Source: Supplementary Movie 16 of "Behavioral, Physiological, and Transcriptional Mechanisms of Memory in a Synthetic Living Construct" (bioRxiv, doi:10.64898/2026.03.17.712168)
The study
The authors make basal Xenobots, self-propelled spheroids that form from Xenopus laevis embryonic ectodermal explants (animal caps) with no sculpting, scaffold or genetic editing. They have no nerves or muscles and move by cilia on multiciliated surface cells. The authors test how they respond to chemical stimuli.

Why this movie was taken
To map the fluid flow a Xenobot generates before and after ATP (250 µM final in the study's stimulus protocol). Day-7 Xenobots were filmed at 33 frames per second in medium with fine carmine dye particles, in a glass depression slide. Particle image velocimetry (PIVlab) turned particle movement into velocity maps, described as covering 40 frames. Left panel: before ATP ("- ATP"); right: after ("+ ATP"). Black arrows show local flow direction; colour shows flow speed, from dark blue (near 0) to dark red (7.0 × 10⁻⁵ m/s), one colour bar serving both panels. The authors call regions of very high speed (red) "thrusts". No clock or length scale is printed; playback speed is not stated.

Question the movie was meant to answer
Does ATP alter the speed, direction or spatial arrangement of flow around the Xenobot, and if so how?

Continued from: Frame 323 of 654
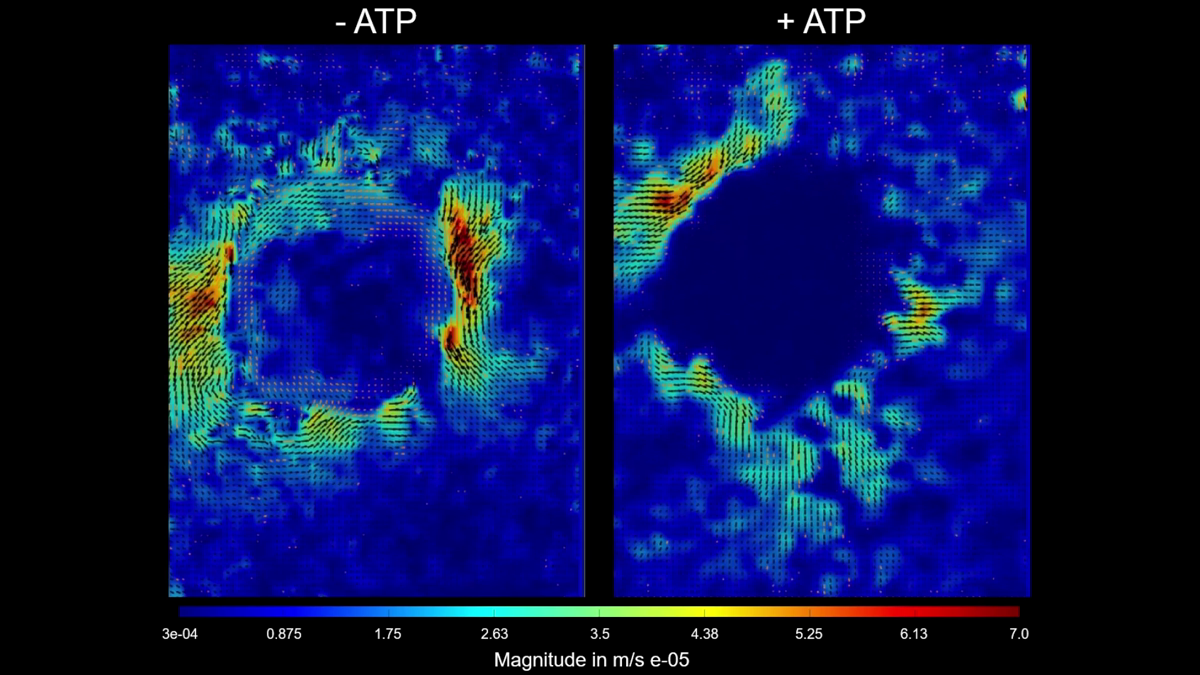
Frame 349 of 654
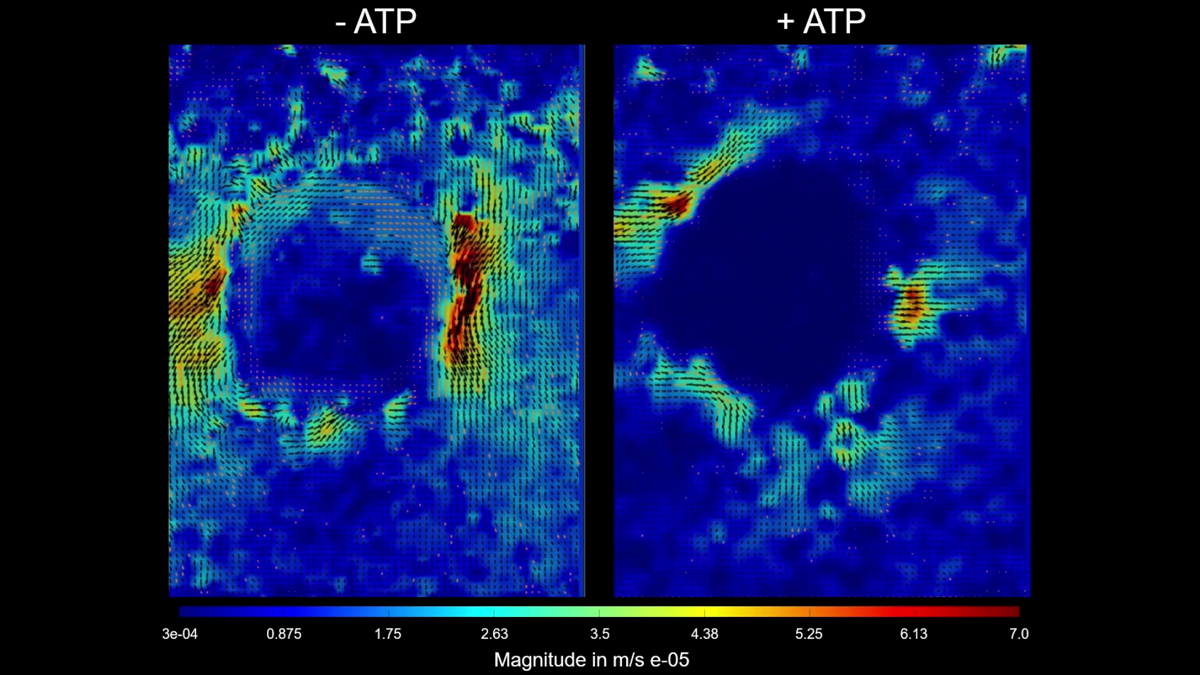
Before ATP, the Xenobot is again surrounded by widespread water motion, so the earlier background episode was not a one-off. At the first of two map updates, distant water reaches about 2 to 3 × 10⁻⁵ m/s; at the next, the lower field mostly quiets, but motion continues beyond the right flank with arrows turned closer to vertical. The body's centre stays still and its rim keeps turning, so the image itself did not shift; drift or false particle matches around the body remain. Right-flank thrusts near 7 preceded the background in both episodes, but shear needs about 0.1 s, several maps, to spread 0.3 mm through water, so a lead of one map does not show that the cilia caused it. The flank stream now fuses into a continuous band, perhaps with drift added.

After ATP, the joint surge collapses in one update: the upper-left stream shortens, the inward jet breaks into small foci and the lower fan nearly disappears. All three regrow at the next, with compact thrusts near 6 at the first two sites. Uneven particle sampling explains this better than calcium signalling.

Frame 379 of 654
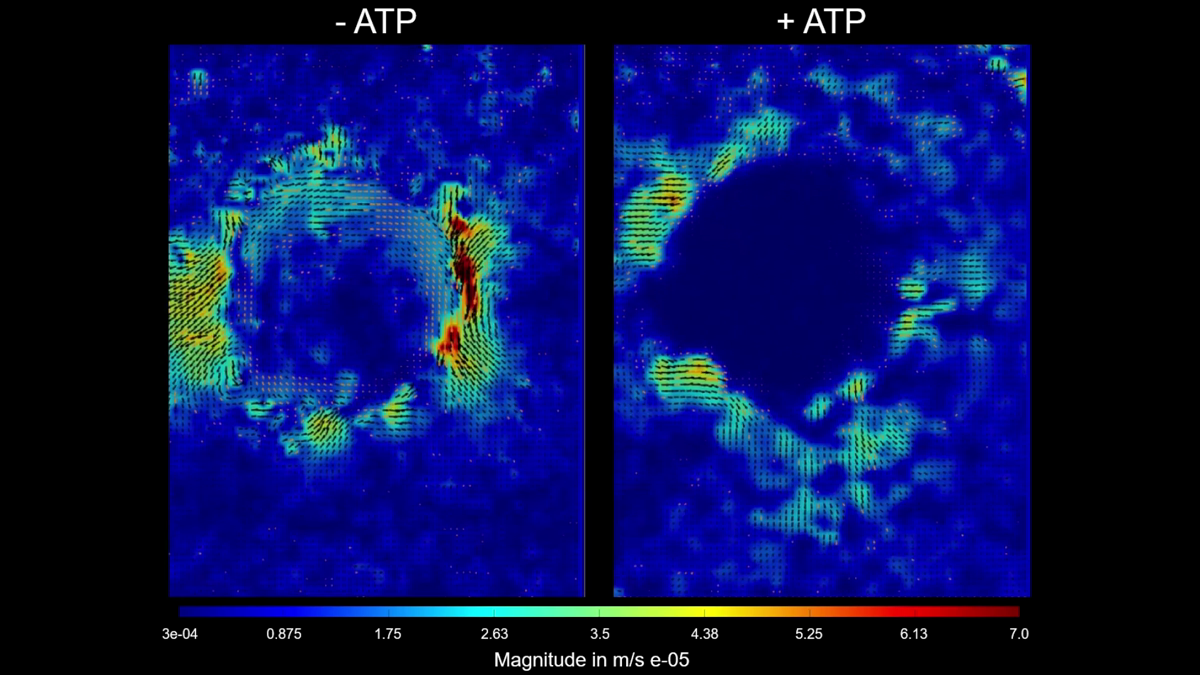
Before ATP, the Xenobot's own pumping shows clearly again as the background motion fades, mostly at the first of two map updates. The right flank still holds foci near 7 × 10⁻⁵ m/s in quiet surroundings, so those peaks are mainly local ciliary drive. Its continuous band separates into an upper ribbon and a lower focus, suggesting that drift may have helped join neighbouring outputs. The left flank falls from above 6 to about 4 to 5, while two compact lower-edge patches hold their places, as fixed ciliated groups should.

After ATP, pumping redistributes around the body. The opposite jet splits and drops to about 4, weaker than in earlier notes, and the upper-left stream divides; at the second update, the lower-left margin rises to about 5 and the lower fan regrows. Such shifts could alter net thrust and torque, yet the body outline barely moves. Output is spread over more sites, not faster, though the weak patches in distant water may be drift or tracking noise.

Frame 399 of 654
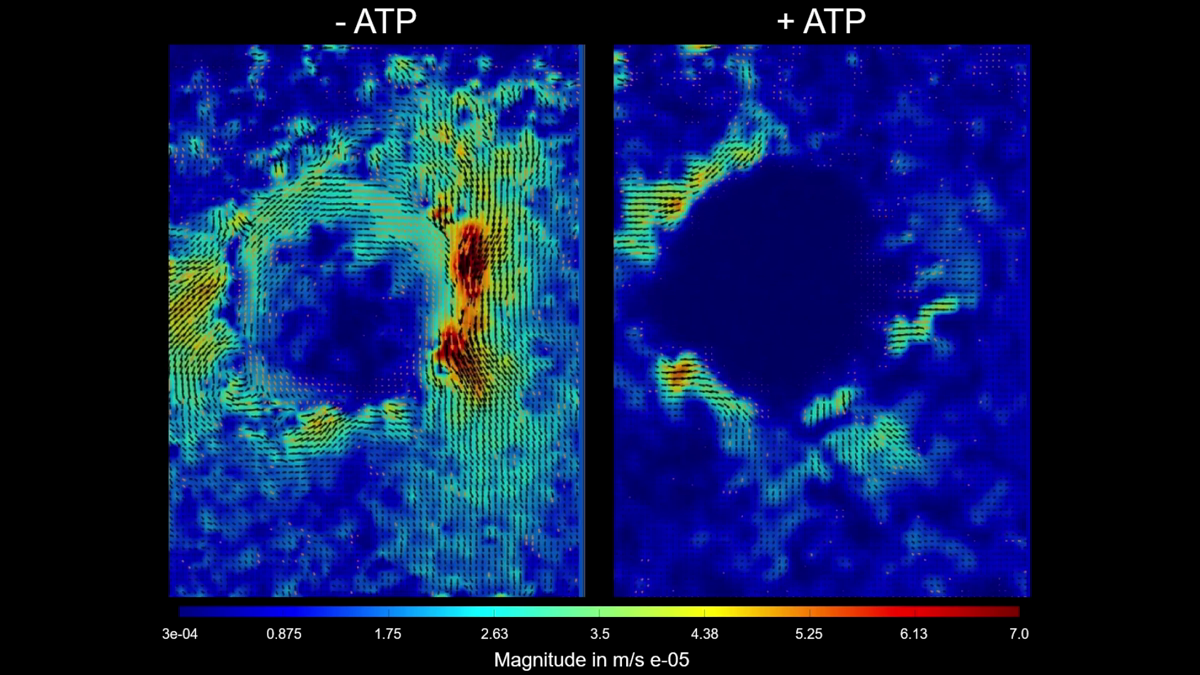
After ATP, the Xenobot's pumping shifts between two sets of sites and back over two map updates. First, the upper-left stream becomes a ribbon near 6 × 10⁻⁵ m/s and the inward jet broadens, drawing slow water from a wide area, while the lower-left margin and lower fan weaken. Then the first pair shrinks, a compact lower-left thrust returns above 5 and the lower fan partly regrows. Earlier joint surges grouped these sites differently, so separately varying output, or its sampling by the camera, fits better than fixed coupling or calcium signalling.

Before ATP, the left flank speeds up first, while right-flank foci stay near 7 in quiet surroundings. A third episode of wide water motion follows, strongest alongside, above and below the right flank and weaker elsewhere. It runs downward, as the flank's own stream does, so flank-driven flow or sheared drift fits better than a simple slide shift, which would also carry the still body centre. The rim band is the body turning clockwise, and it quickens to nearly 3.

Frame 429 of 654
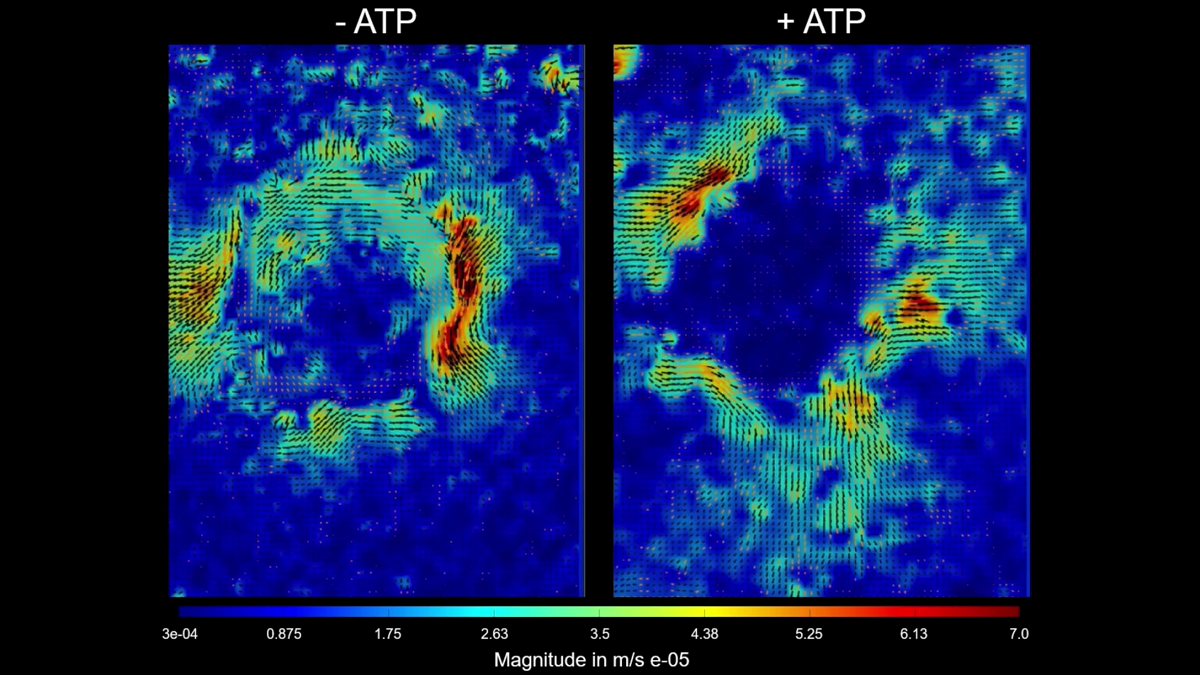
After ATP, the Xenobot's pumping sites surge together, the widest joint surge so far. At the first of two map updates, the upper-left stream strengthens while the lower-left thrust fades. At the second, the upper-left reaches about 7 × 10⁻⁵ m/s, the inward jet exceeds 6, and the lower-left and lower sides rise to about 5, feeding a broad fan that leaves the body. Sites that had just alternated now rise together, which argues against fixed opposition between them. But weak, disordered vectors also appear within the body, which is otherwise motionless after ATP, so noisier tracking probably inflates this map.

Before ATP, the surrounding motion fades again, mostly at the first update. The right-flank foci then fuse into a continuous ribbon near 7 in much quieter water, so drift is not needed to join them, as I had suggested. The turning rim slows to about 2, then returns to about 3 without the wide background motion. Body rotation and background motion are therefore separate. The body interior also becomes patchier in this map, so noise may touch this panel too.

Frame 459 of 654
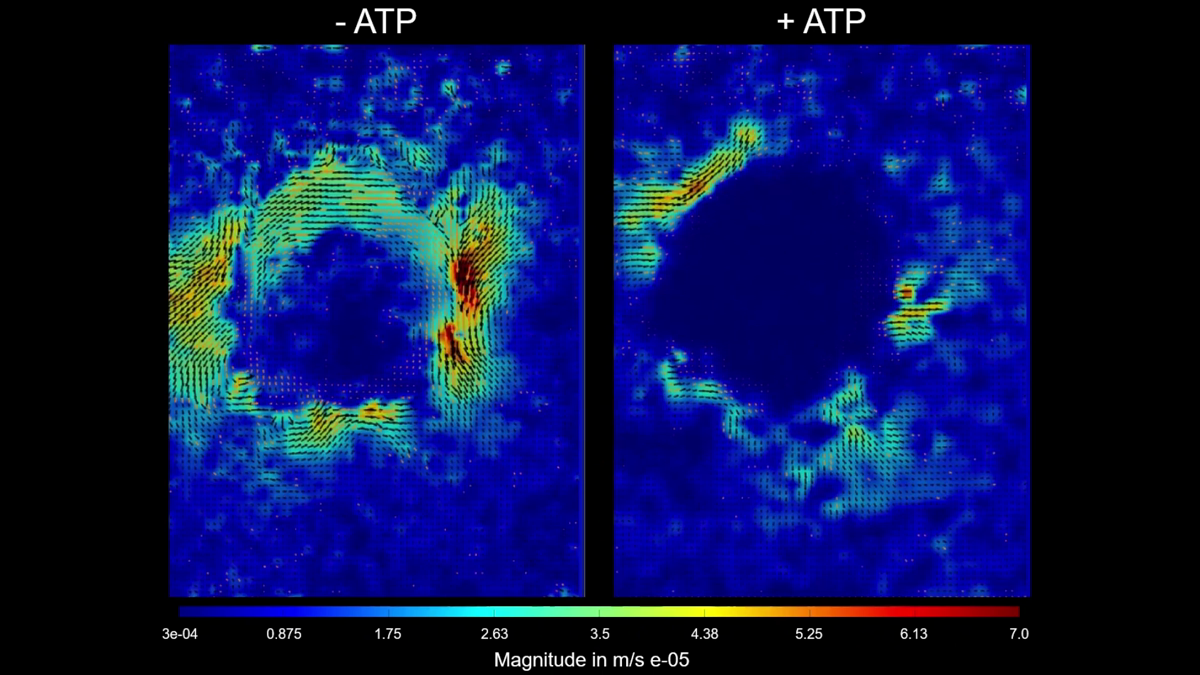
After ATP, the Xenobot's widest joint surge ends in a single map update, leaving compact pumping at the same sites. The inward jet shrinks from above 6 × 10⁻⁵ m/s to small foci near 5, the upper-left stream becomes a thin ribbon, and the lower fan breaks up. Weak vectors inside the body vanish at the same moment and distant water quiets, which strengthens the suspicion that tracking noise inflated the surge. What remains is probably closer to the ciliary contribution. At the next update the lower-left thrust fades while the lower fan partly regrows, so these neighbouring sites still vary separately.

Before ATP, the right flank first narrows to a ribbon near 7, then separates into two foci. At that second update the left flank and lower edge strengthen while distant water stays fairly quiet. The body's own clockwise rotation quickens too, its upper rim rising from about 2 to just above 3, the fastest so far. Stronger drive at the left flank, which pushes water down and so turns the body clockwise, could link the two, though one map cannot show it.

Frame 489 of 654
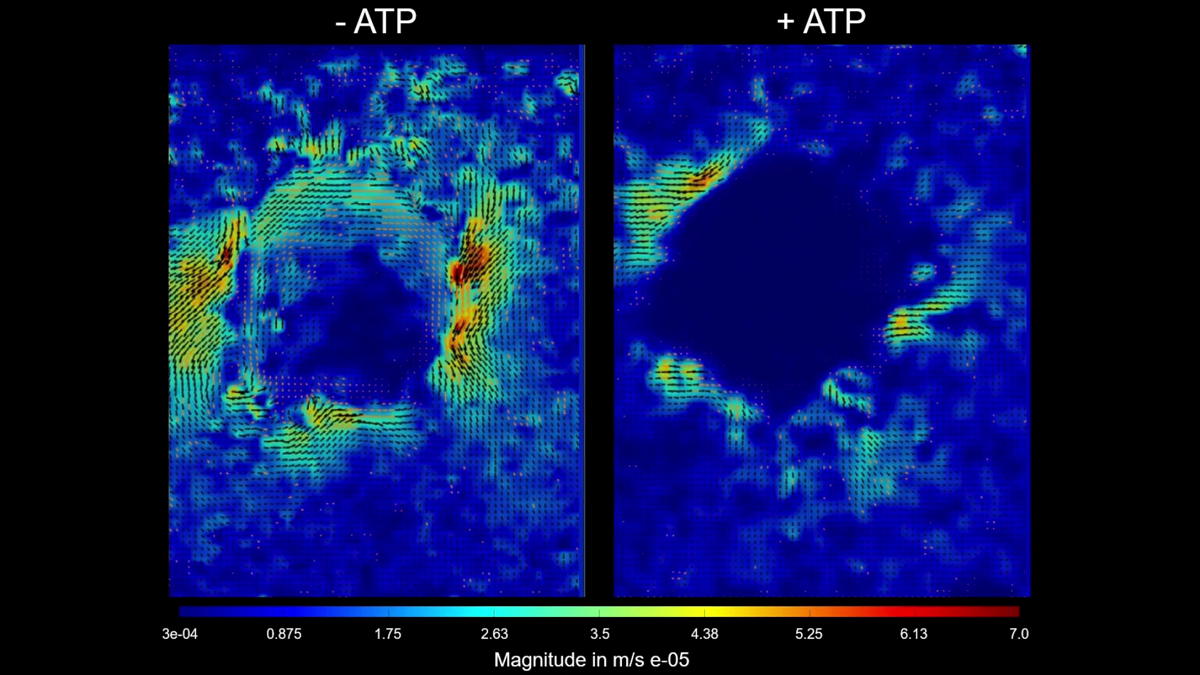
After ATP, the Xenobot's lower-left pumping site fires its strongest thrust yet, and this time local ciliary drive is the likelier source. At the first of two map updates it jumps to about 6 × 10⁻⁵ m/s while the body interior stays still, so the inflation suspected in the widest surge is less likely here. The upper-left stream also nears 6, but the inward jet does not gain. At the next update the lower-left splits into two weaker foci near 4 to 5, the upper-left shortens and the jet becomes a narrow stream running into the body margin.

Before ATP, the right-flank foci fuse near 7 and feed a slower plume running down and away past the body's lower end, while the lower edge weakens and the turning rim slows. Uniform drift should not act so selectively, so flank-driven flow gains support, though sheared drift could add to it. The plume then mostly fades as the flank separates into foci and the lower edge regrows.

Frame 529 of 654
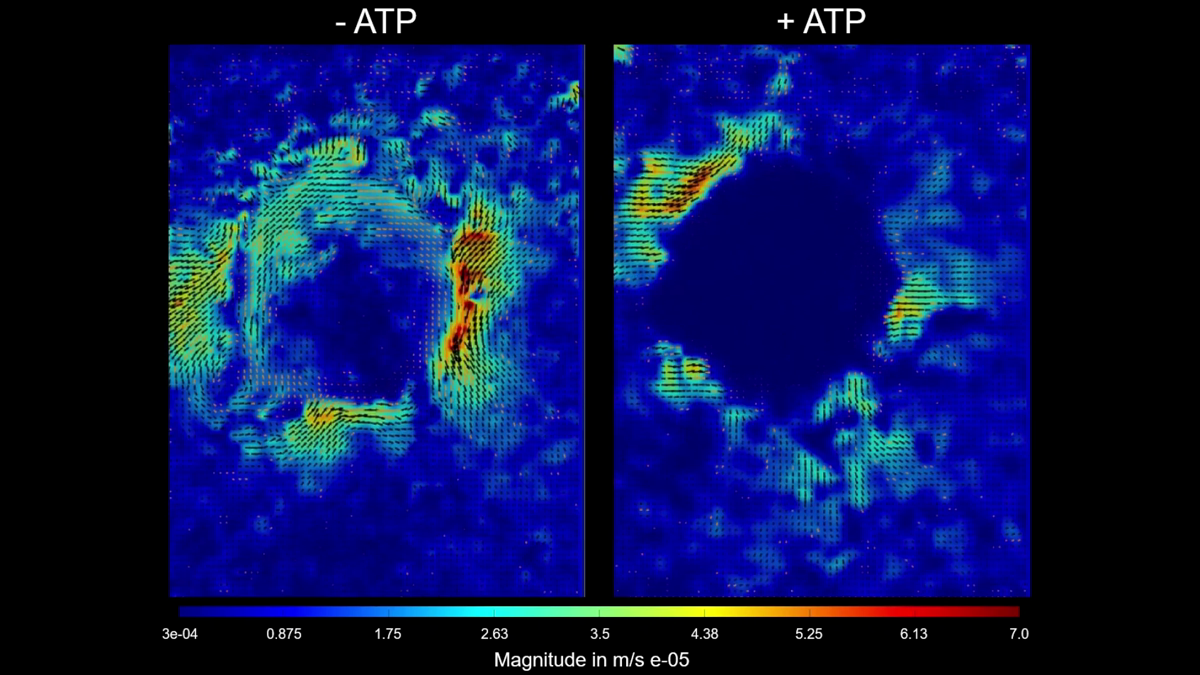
Before ATP, the Xenobot's lower edge behaves like two neighbouring ciliated groups that trade the lead. At the first of two map updates, the patch nearer the right flank gains a compact thrust of about 6 to 7 × 10⁻⁵ m/s. At the next it subsides, and the patch nearer the left flank becomes the faster one, at about 5. Both sit where compact patches appeared earlier, and the water below is quieter, so local ciliary output explains this better than drift. The right flank forms a chain of foci near 7, then a ribbon near 6, while the left flank slows. The body keeps turning, at 2 to 2.5 at the rim.

After ATP, the upper-left stream lengthens along the margin and reaches about 6, holding through both updates. The inward jet turns from a narrow stream into a broader one fed from a wider area, and the lower side sends out slow flow, while the lower-left does not strengthen. The body interior stays still, so body movement cannot explain this. Pumping remains distributed over separate sites, with less fast water than before ATP.

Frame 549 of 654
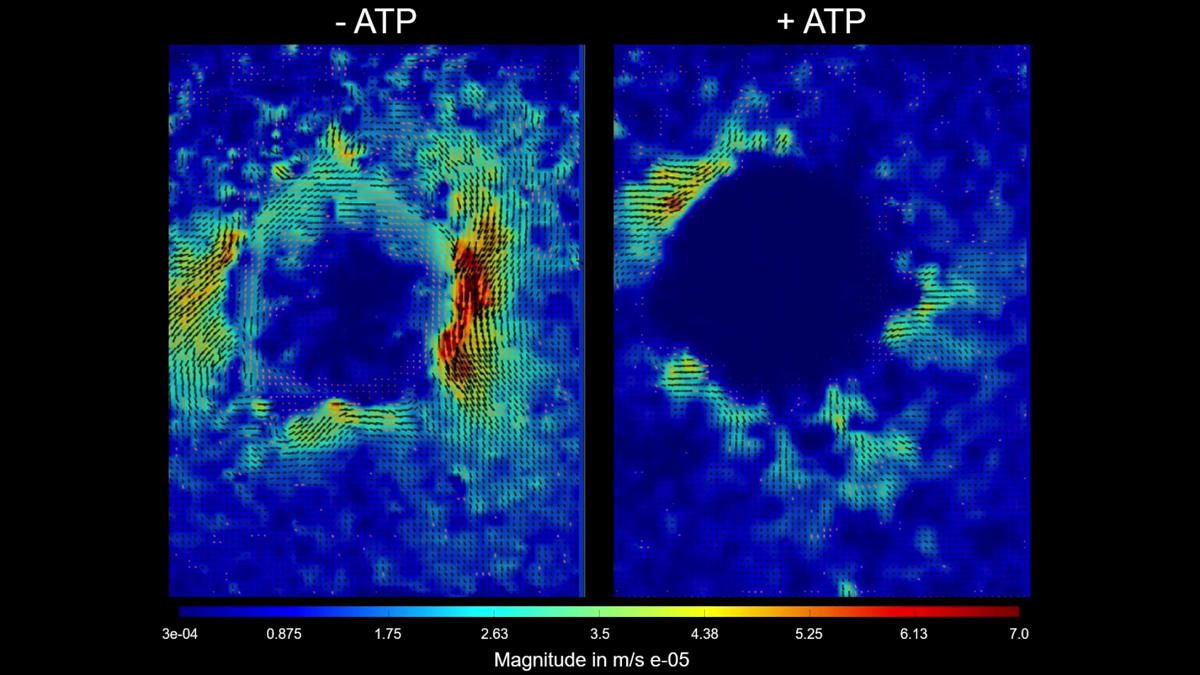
Before ATP, the Xenobot's right flank drives a broader stream as water around it starts moving again. At the first of two map updates the lower edge slows and the left flank gains slightly, while distant water stays quiet. At the second, the right-flank foci fuse into a core near 7 × 10⁻⁵ m/s. Water beside, above and below that flank rises to about 2 to 3, fading with distance and toward the opposite lower side. This grading fits flow driven by the flank's cilia better than uniform drift, although sheared drift could contribute.

After ATP, a thin current first links the inward jet to the lower side along the margin, while the lower-left site fires a tiny thrust near 6. Water drawn in on the right would thus turn along the surface and leave through the lower fan; tracer particles take this same path in the study's companion film, so the link is probably real. It then breaks in the map, leaving a weaker inward jet, a slower lower-left patch and a spread lower fan. Fast water remains scarcer than before ATP.

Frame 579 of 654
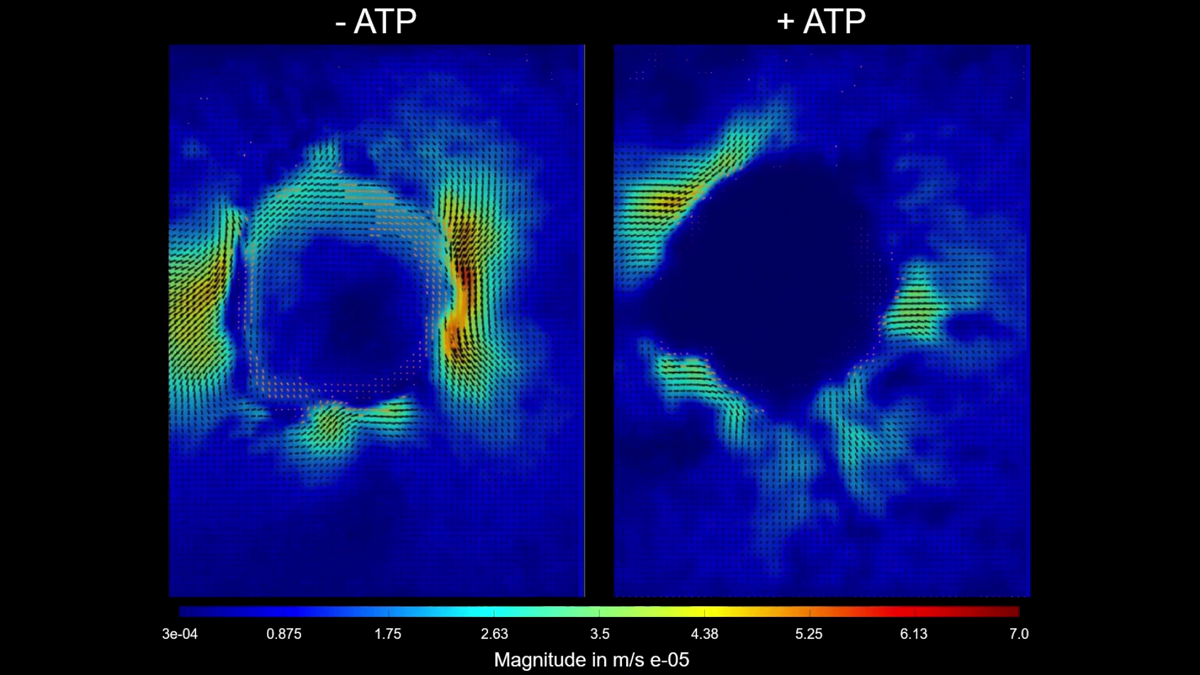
The Xenobot's lasting pumping layout now emerges in both conditions, because the last of two map updates is a time average: it matches the mean of the preceding 39 maps, and speckle vanishes from both panels at once. The sudden smoothness is therefore not a ciliary response.

Before ATP, the flanks dominate. The right stream averages about 5 to 6 × 10⁻⁵ m/s and the left about 4 to 5, both driving water downward, with two slower lower-edge patches. Distant water is almost still, so the background episodes were transient. The rim band survives averaging because the body turns steadily clockwise, at about 2 at its rim and zero near its centre.

After ATP, the body is motionless and output is shared among the upper-left stream (about 4 to 5), which leaves the body, the jet running inward on the opposite side, the lower-left and two lower fans. The thin link between the jet and lower side returned one update earlier but mostly averages out. ATP is associated with lost rotation, weaker thrusts and rearranged flow: water above 3.5 covers about one seventh of the earlier area. One Xenobot cannot establish cause.

